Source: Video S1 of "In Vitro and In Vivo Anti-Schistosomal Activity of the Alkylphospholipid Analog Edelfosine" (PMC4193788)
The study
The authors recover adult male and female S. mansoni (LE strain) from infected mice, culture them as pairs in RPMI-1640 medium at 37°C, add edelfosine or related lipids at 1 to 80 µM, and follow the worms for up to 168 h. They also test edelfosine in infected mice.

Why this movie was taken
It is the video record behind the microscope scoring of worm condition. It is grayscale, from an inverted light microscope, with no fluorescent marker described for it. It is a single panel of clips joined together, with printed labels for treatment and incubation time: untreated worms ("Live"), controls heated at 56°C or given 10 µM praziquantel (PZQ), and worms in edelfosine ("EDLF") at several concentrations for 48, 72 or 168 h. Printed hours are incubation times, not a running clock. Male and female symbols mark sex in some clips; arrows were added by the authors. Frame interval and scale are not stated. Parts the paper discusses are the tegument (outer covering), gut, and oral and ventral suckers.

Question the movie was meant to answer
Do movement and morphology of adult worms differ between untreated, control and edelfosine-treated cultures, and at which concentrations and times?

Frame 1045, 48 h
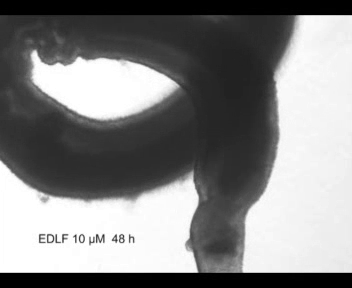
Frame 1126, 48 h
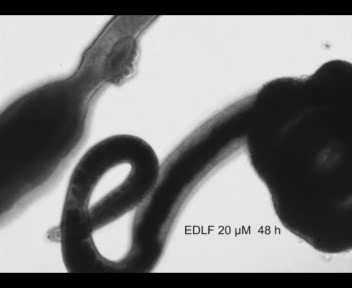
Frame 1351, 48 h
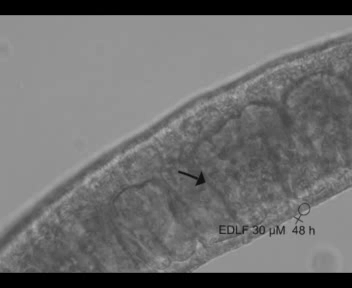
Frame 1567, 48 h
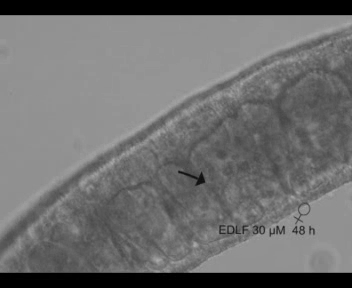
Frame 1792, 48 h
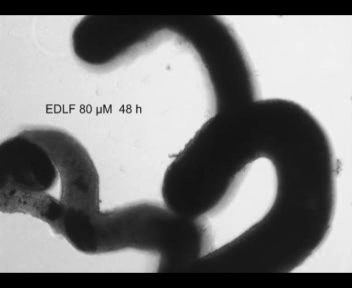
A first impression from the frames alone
Compartment walls pucker and smooth inside an intact-looking female. Seen: scalloped compartments are separated by cross-walls. One wall goes from stepped to smooth, puckers and smooths again, a lobe bulges and fades, and granules rearrange, while the tegument border stays smooth. Whole-body sliding alone would not change the internal shape. Inference: this is probably gut-wall contraction against a folded or distended gut; squeezed vitelline lobules are the alternative. The male clip at the same dose and time is blebbed and still, so internal activity and an intact surface go together here. The authors' arrow suggests they saw a gut change, but no untreated female is shown at this magnification.

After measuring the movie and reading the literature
Bloated fluke gut swings but barely reshapes
In one drug-treated female blood fluke, the rounded compartments are what the authors call a swollen gut, and no compartment wall was seen to pucker and smooth once the swinging of the whole body segment was removed, although a small shared shift of the walls remains.

What cannot be tested comes first. This is one female in one clip. There is no untreated female at this magnification, no dye in the gut and no record of focus or rolling. Drug cause, gut identity and the source of small residual movements therefore remain untested.

A female schistosome has a single posterior gut tube surrounded by yolk-gland follicles. At 30 µM edelfosine for 48 h this female shows rounded, scalloped compartments under a smooth border. The first reader saw walls pucker and smooth, a lobe fade and granules move, and inferred gut contraction.

The compartments are real; the local puckering was not found. The segment swings about 66 pixels and 8 degrees, while its border keeps its shape to within a third of a pixel. Straightened along that border, the small left lobe and the domes remain visible. The notch is present in 32 of 32 sampled frames, 3.5 to 5 pixels deep. When I artificially flattened the notch in eight real frames, the reading fell from 4.3 to 2.9, 1.6 and 0.9 pixels, so the measurement can see smoothing.

Some results go against a purely rigid worm. The walls in all six measured patches shift together, over about 3.7 pixels peak to peak, and do so smoothly in time; 15 of 15 patch pairs correlate positively. The shift partly follows pose (r = -0.58), so rolling or flattening is my preferred cause, but gentle uniform gut or body-wall movement is possible. After subtracting it, each patch moves by only about half a pixel.

The contents are less repeatable than the outer tissue: 57 % against 90 % static variance. Their similarity hardly falls with time (0.67 to 0.63, unrelated patches 0.18), which argues against lasting rearrangement, but the cause of the frame-to-frame differences is unexplained and I had no moving-granule control.

Whether the female swings herself is open. A speck in the medium follows the body at about 0.4 times the distance, as dragged fluid or rocking medium would. The male clip at this dose is still.

The source paper already names this structure a severely dilated gut and points to tegument damage in the male. Its viewed figures add no matching control. Dilated gut is a known drug phenotype: harmonine and some biarylalkyl amides produce it.

Conclusion: an already reported dilated gut whose apparent puckering is mainly whole-segment motion sampled in sparse stills, with a small shared wall shift left unexplained.

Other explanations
1. Local gut-wall contraction or peristalsis. For: frame-specific patch shifts. Against: notch in 32 of 32 frames, patch residual SD about 0.5 px. About 10 %; movements below about 2 px are not excluded.
2. Uniform slow change in gut or body-wall depth. For: shared shift in 15 of 15 patch pairs, smooth in time. Against: only partly separable from pose (r = -0.58), no width measurement. About 25 % as a biological contributor.
3. Slight roll or focus change giving the shared shift. For: correlation with pose, variable speck strength. Against: roll was not measured; sharpness and vertical pose do not predict interior similarity. About 60 % as main source.
4. Granule rearrangement. For: interior static fraction 0.57. Against: no appreciable decay with lag, 0.67 to 0.63. Brief reversible motion cannot be told from roll or compression. About 20 %.
5. Vitelline lobules, not gut. For: follicles surround the posterior caecum; no tracer. Against: authors' legend and the compartments' share of the visible body. About 20 %.

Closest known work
Nearest: PMC4193788 (source, opened): the same clip and arrow, named severely dilated gut. Left over: only whether the wall moves, and local puckering was not found.
PMC6436750 (harmonine, passages opened): severe gut dilatation in both sexes, confocal support, tegument bubbles; same phenotype, different compound.
PMC7687077 (biarylalkyl amides, passages opened): gut dilatation in females, some compounds listed without tegument damage; same tissue combination, different compounds.
PMC4055459 (imatinib, passages opened): bulges, gastrodermis detachment and collapse; different gut damage.
PMC4133383 (feeding review, passages opened): caecum surrounded by vitelline follicles; oesophageal peristalsis and intense anterior gut activity in males, so gut movement is known in kind.

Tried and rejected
Stage motion as sole cause of the swing: the speck moves about 0.4 times as far as the border. Lasting granule rearrangement: similarity hardly decays. Pose or sharpness as the cause of interior differences: 1 % explained. Fully rigid segment: rejected by the shared wall shift. Failed: body width (lower edge leaves the crop). Limits: the single dark-spot search jumped by up to 14 px along the axis (SD 3.4) and is not a validated track; dynamic-programming trace had SD up to 1.9 px at the cleft; left-wall matching is poorer (NCC 0.64-0.71, arrow masked); speck displays were saturated and weak detections were dropped by hand.

